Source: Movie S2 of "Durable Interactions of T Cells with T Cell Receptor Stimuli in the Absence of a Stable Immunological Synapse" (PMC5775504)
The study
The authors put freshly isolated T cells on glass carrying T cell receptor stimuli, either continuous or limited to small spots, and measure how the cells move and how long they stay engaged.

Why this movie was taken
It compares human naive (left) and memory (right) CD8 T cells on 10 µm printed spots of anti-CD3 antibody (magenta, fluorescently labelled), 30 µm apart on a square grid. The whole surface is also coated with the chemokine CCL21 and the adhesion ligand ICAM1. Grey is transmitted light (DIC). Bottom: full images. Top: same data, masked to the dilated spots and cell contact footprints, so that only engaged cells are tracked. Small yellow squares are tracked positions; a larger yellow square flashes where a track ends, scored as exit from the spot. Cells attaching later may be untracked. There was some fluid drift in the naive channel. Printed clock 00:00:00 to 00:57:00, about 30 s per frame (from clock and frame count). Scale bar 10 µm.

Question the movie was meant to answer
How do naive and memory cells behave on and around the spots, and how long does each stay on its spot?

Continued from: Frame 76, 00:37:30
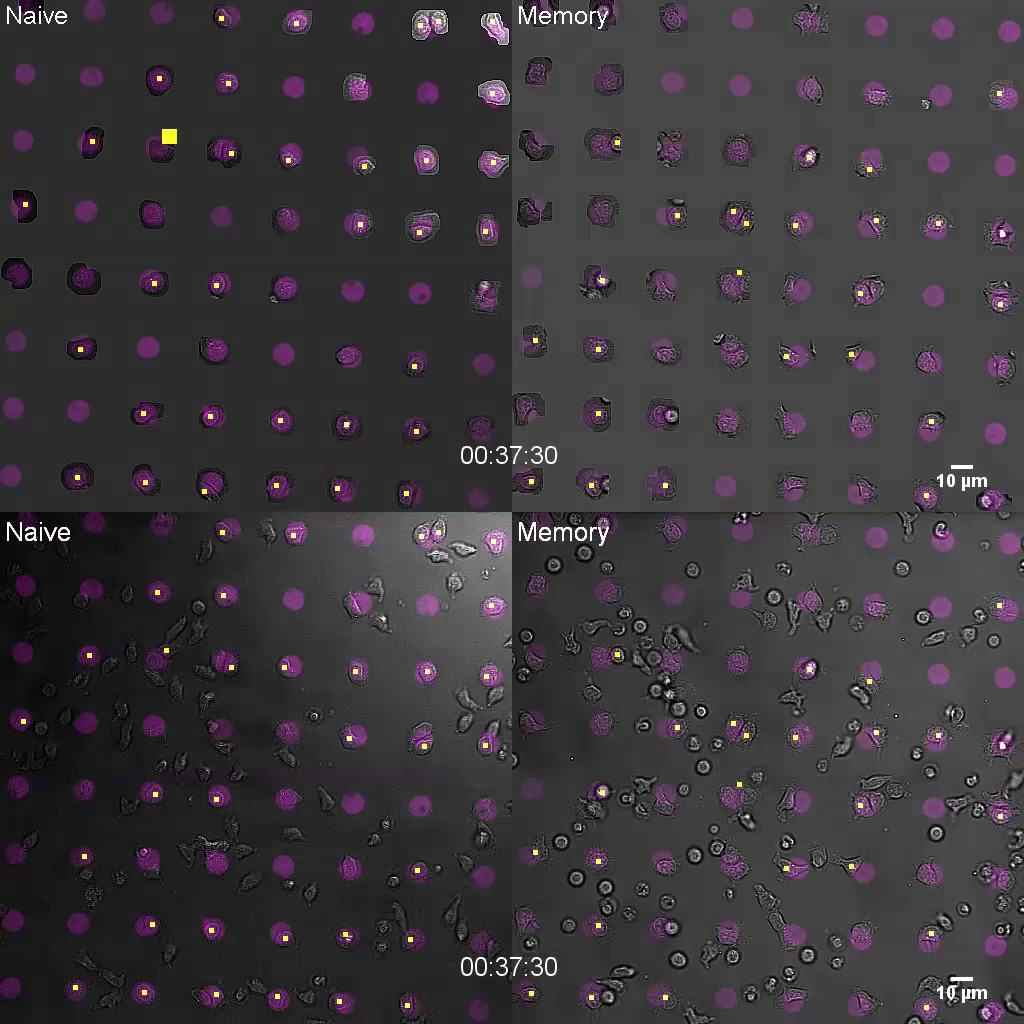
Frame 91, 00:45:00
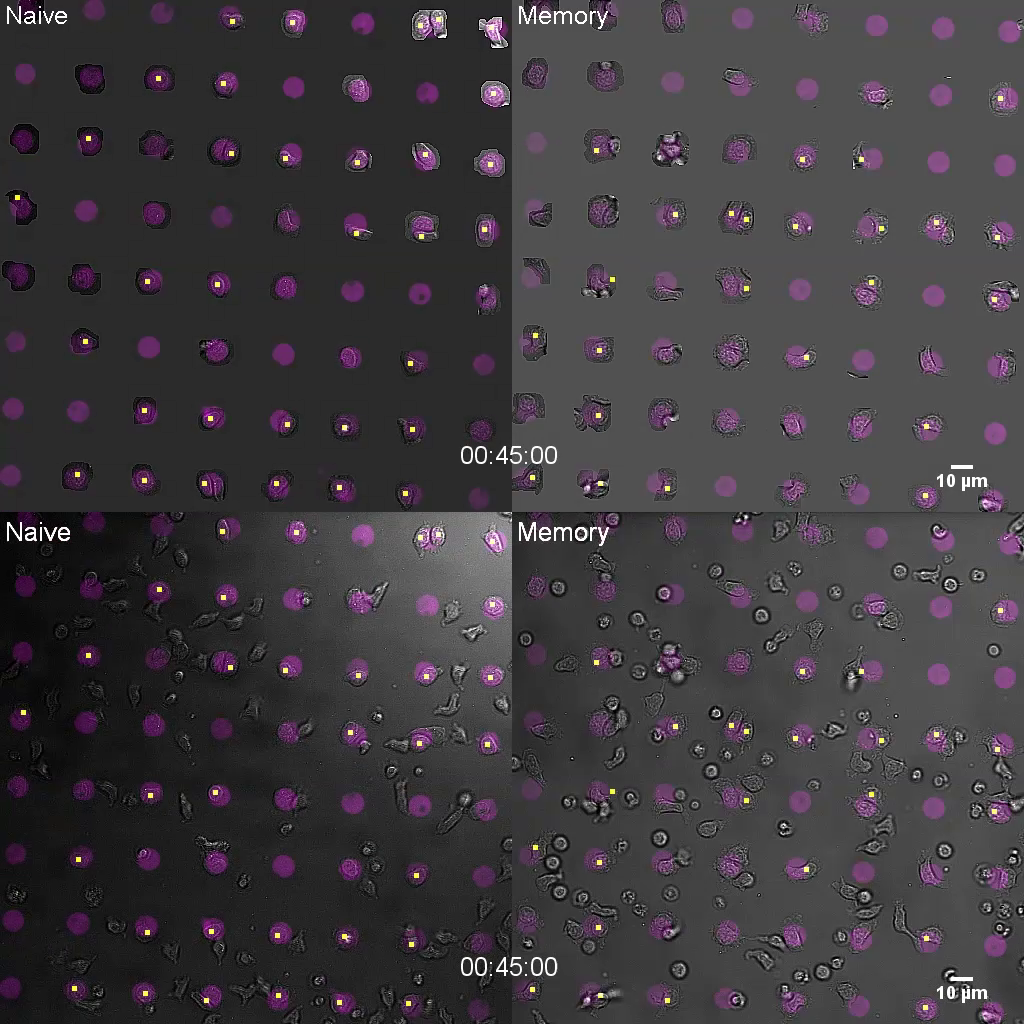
Naive cells hold their TCR contacts through these 7.5 minutes, while memory cells keep testing theirs. The masked view loses no naive track, although one naive cell slides to the lower rim and exposes most of its anti-CD3. Two open naive spots become covered, so capture continues. The full view's exit flag at 42:30 repeats the departure the masked view flagged at 37:30, putting its lag at about 5 minutes.

One memory track ends between 42:30 and 44:00: the cell that had thinned beside its spot kept that narrow contact for at least 5 minutes, then left bare antibody. Its neighbour, also rim-attached, instead crosses back and spreads over its spot, probably because protrusion turned toward the stimulus. Another tracked memory cell shrinks to a thin, elongated contact at the edge. Untracked memory cells vacate three spots and occupy one, turnover the tracks miss. Elsewhere, spread memory contact becomes a bright, lobed cluster, either crowded contracting cells or blebbing, perhaps from cell death.

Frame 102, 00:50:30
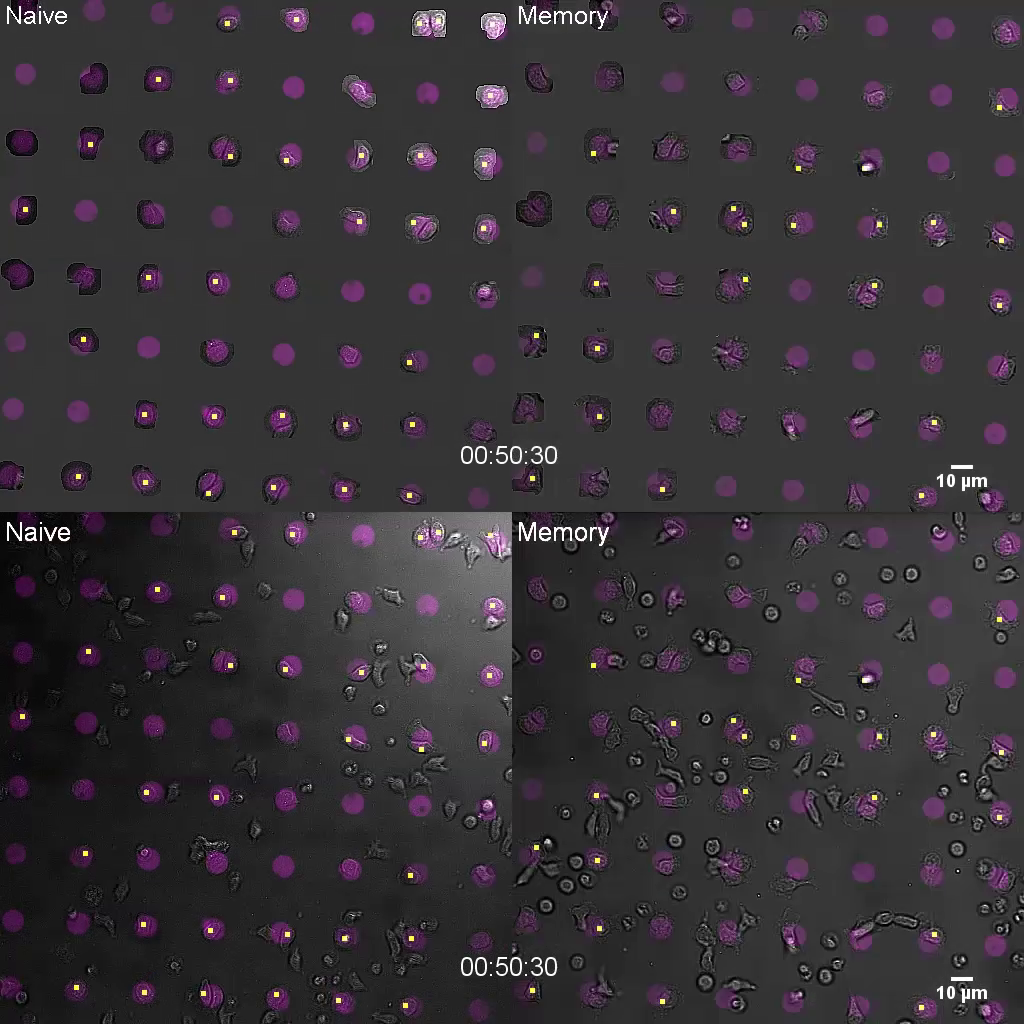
Naive cells keep their TCR contacts and even repair weak ones, while memory cells still lose some. The masked view drops no naive track. The naive cell that had slid to the lower rim is back over its anti-CD3, another off-centre one recentres, and a newly arrived cell covers an open spot at the edge of the field. Residual signalling probably lets protrusion turn back toward the stimulus.

Two memory tracks end. The one flagged at 49:30 had already slipped to one side of its spot and leaves it bare; the one flagged at 45:30 ends while cell material still covers the antibody. An untracked memory cell also vacates a spot. Other memory contacts shift without loss: one tracked beyond its rim moves inward, while a centred neighbour shifts to the edge. The memory cell that had thinned at its spot's rim now holds a flat contact along one edge. A separate bright cell attached beside it swings between elongated and compact, and at 50:30 it stands over that edge.

The bright, lobed cluster has given way to a spread contact, with round cells grouped nearby, so crowding now seems likelier than death-related blebbing.

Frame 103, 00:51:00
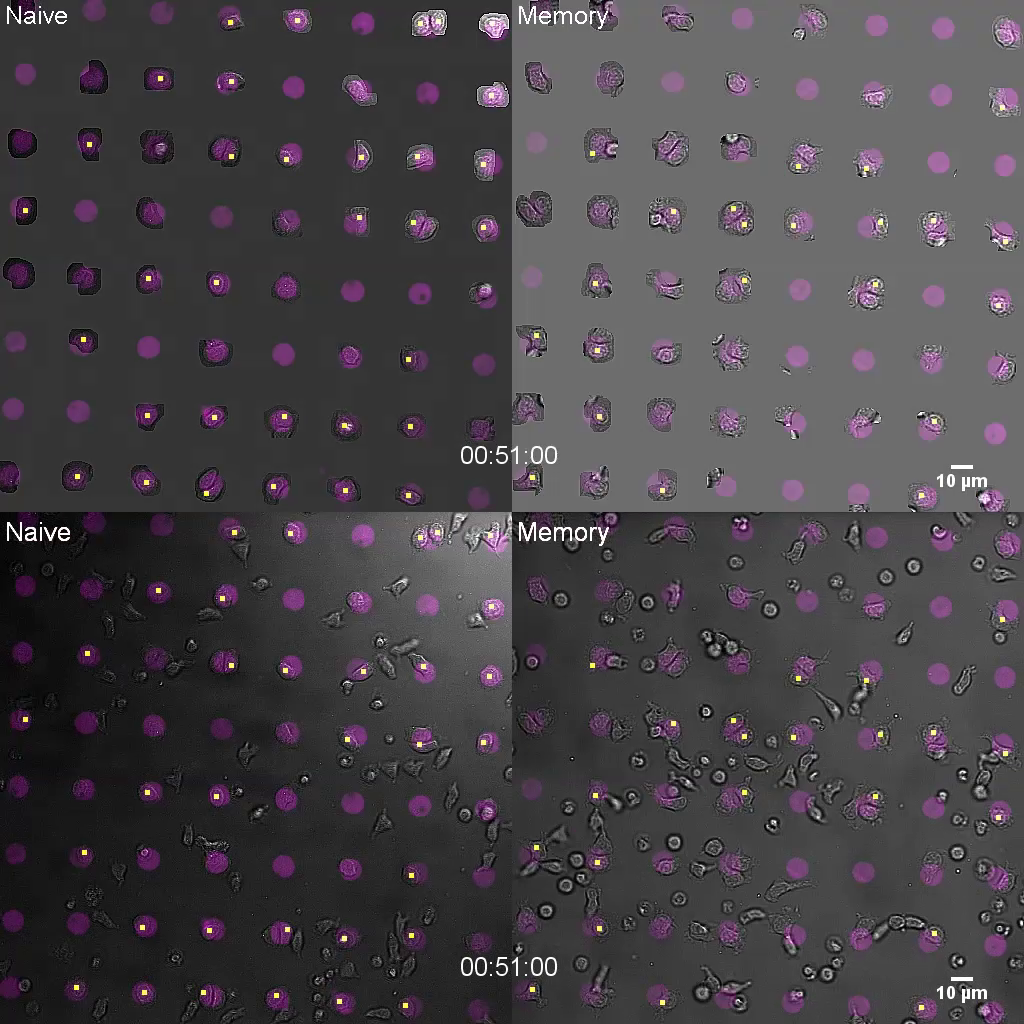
Neither population loses a tracked cell over this half minute, and most contacts change little. On the memory spot where a compact, bright body stood at 50:30, that body now lies elongated away from the antibody, and the flat contact along the lower edge comes back into view. The tracked cell has therefore probably not retracted and spread again: a loosely attached neighbour has tipped over, while the tracked cell keeps its narrow TCR and LFA-1 contact and leaves much of the anti-CD3 above it open.

Untracked memory cells are less settled. One elongated cell lying on a spot's lower part moves beyond its edge and leaves the antibody almost bare, as expected of a cell still crawling under CCL21 rather than held by its receptors. On another untracked spot, a bright body again swings from compact to elongated beside a thin contact.

Most tracked naive cells barely move, although one shifts sideways and uncovers part of its antibody without exiting. The lighter background around masked memory cells is a display change, not increased cell signal.

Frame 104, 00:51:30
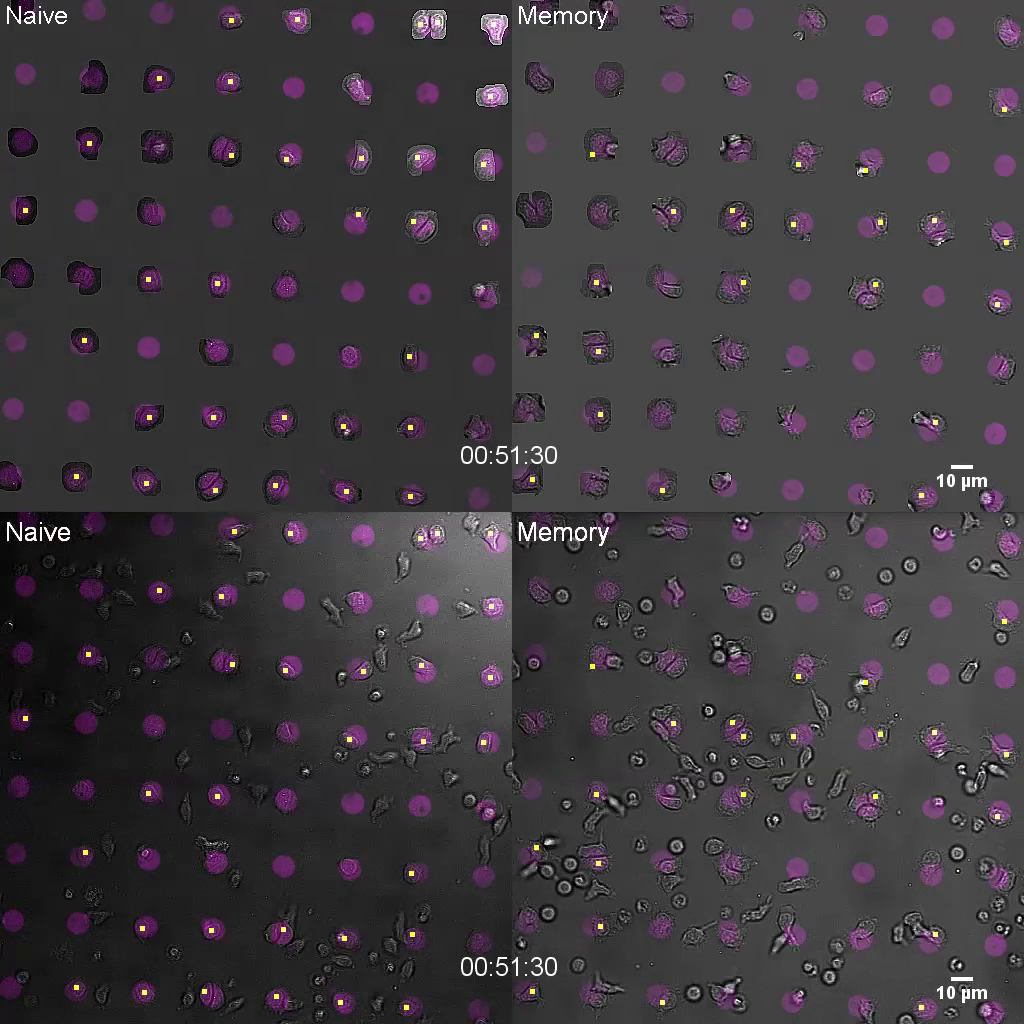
Neither population loses a tracked cell over this half minute. The memory cell on the lower rim of its spot keeps a flat, partial contact, and most of its anti-CD3 stays open. The bright body attached beside it draws in from elongated to compact; because both can be seen side by side, this is probably the neighbouring cell shortening on its anchor, not contraction of the engaged cell. What joins the two cells is not visible.

Two untracked memory cells move toward stimulus. One, narrow and bright beside its spot at 51:00, is rounder and overlaps the antibody's edge, and another now overlaps the edge of a nearby open spot. Half a minute is too short to tell capture from passing contact.

Tracked naive cells keep broad contacts as elongated neighbours between spots continue to crawl. One naive cell's tracked position shifts by less than a spot width while staying engaged, so retention still permits small movements.

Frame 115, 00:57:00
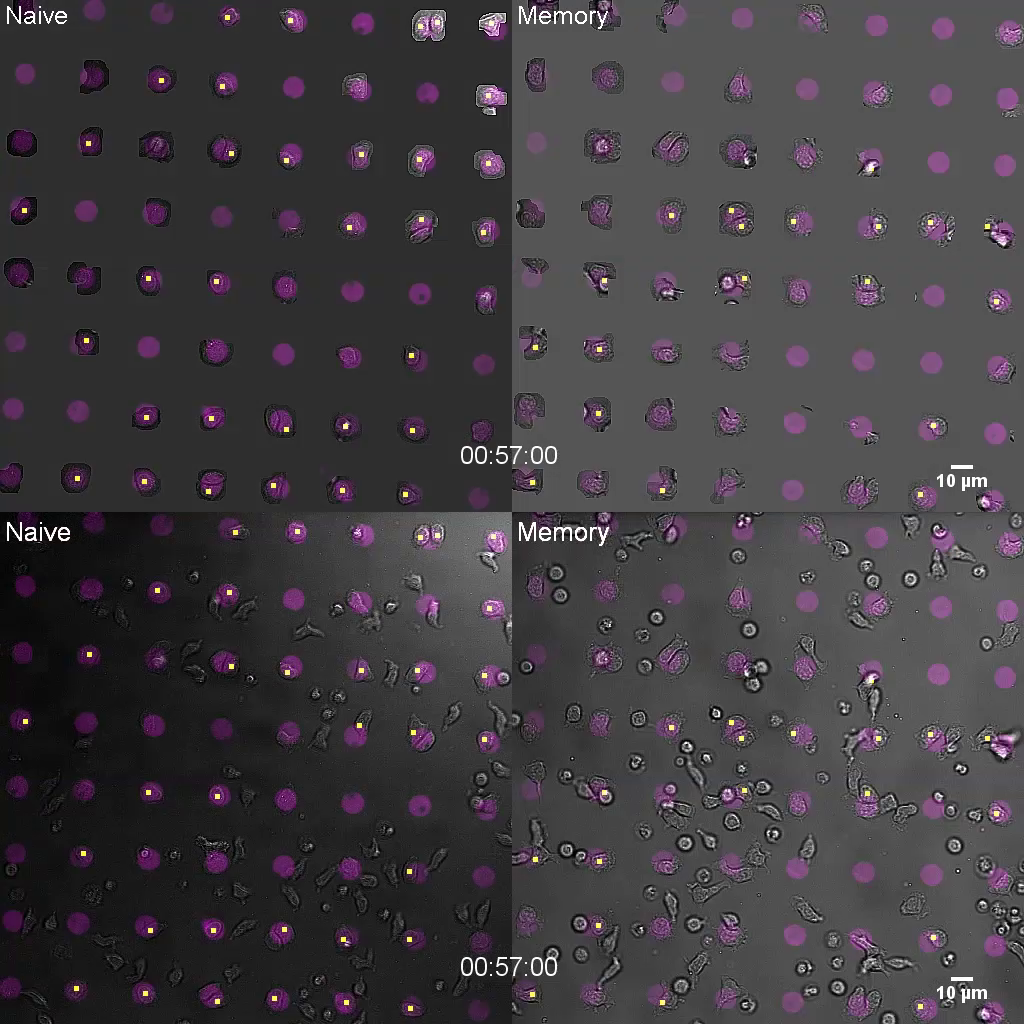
The population difference holds to the end of the movie: three memory tracks end in this interval, at 53:00, 56:00 and 56:30, and no masked naive track does. The 56:30 cell, long held at its spot's lower rim, leaves bare anti-CD3. The other two spots still bear spread cells, so those endings do not prove loss of all contact.

The memory cell with a bright neighbour has slipped further down and now sits largely below its spot, yet remains tracked, so a narrow TCR and LFA-1 contact probably tethers it. The bright neighbour keeps changing length beside it. Of the untracked cells, the one overlapping an open spot's edge at 51:30 was only passing, whereas others spread on two open spots, one within about a minute of lying along the rim. TCR-driven arrest therefore still works; memory cells seem to sustain it less well.

One naive cell recentres from its spot's upper rim. The full view still shows its old position, supporting the roughly 5-minute lag.

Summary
CCL21 and ICAM1 drive crawling everywhere, while anti-CD3 crosslinks the TCR complex only on the spots. Engaged cells spread over the antibody. Persistent or resumed protrusion can carry a contact off a spot this small. In other work, a symmetric synapse polarizes before motility resumes (PMC7049817); signalling was not imaged here.

At 00:00 both populations were already engaged. Naive cells mostly kept broad contacts, with six masked-view exits (13:30, 17:00, 18:30, 23:30, 31:00 and 37:30) and none afterwards. Memory cells repositioned within the first minute and kept losing tracks until the last minutes, often from the rim. Rim contact was reversible: some cells held it for minutes, and some returned to the centre. Capture continued in both populations, so occupied spots did not decline (about 38 to 45 of 63 naive, 35 to 44 of 63 memory). In the masked views, naive tracks fell from 39 to 35 (26:00) and 33 (57:00). Memory tracks fell from 44, including one ending at 00:00, to 28 and 19.

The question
Naive cells stay longer and more central; memory cells hang over rims and lose more tracks. About 85% of initial naive tracks survive to 57:00, against about 43% of memory tracks, which fall below half at 53:00. Tracked positions lie a median 2.1 µm from the spot centre in naive cells and 3.5 µm in memory cells, and outside the spot radius in about 4% and 15% of observations. Staying is not immobility: median steps are 0.67 µm per 30 s in naive and 0.79 µm in memory cells, part of it tracking noise. So the movie does not show that naive cells persist because they form a stable, stopped synapse. Compare 00:00, 15:30, 26:00, 37:30 and 57:00. Off spots, many cells of both types are elongated and crawling.

The movie answers the behavioural comparison clearly and dwell time only partly. Attachment preceded recording, most naive tracks outlast it, and later arrivals are often untracked. Only about 11 of 25 memory track ends leave the spot bare; others leave a partner or a spread contact, and markers sometimes hop between neighbouring cells. The naive full view runs 5 minutes behind the masked one and includes one earlier exit (2:30). Naive drift and denser memory cells add uncertainty. One field each cannot show donor variation.

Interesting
1. Rim contacts can persist or recover in both populations. A small TCR and LFA-1 contact may tether a cell until protrusion chooses a direction. I am confident of the behaviour, not the mechanism. Image F-actin, LFA-1 and calcium together, and block LFA-1 after cells reach the rim.

2. Cells share spots, sometimes throughout: one naive and one memory pair remain tracked at 57:00. In other pairs one cell leaves while its partner stays, so competition may promote some exits, but is not sufficient. Bright, out-of-focus bodies also swing from the edges of several memory contacts, probably second cells held at one end. Sharing is clear; competition and tethering are guesses. Label cells in two colours, vary density and spot size, and compare dwell times of single and paired cells.

3. Many memory cells off spots stay round and bright-rimmed, far fewer naive cells do. Memory CD8 cells include CCR7-negative subsets in other work (PMC11401694), so these may respond weakly to CCL21; poor adhesion or viability are alternatives. The difference is clear, its cause uncertain. Sort by CCR7 and CD62L, add a viability dye, and repeat without CCL21.

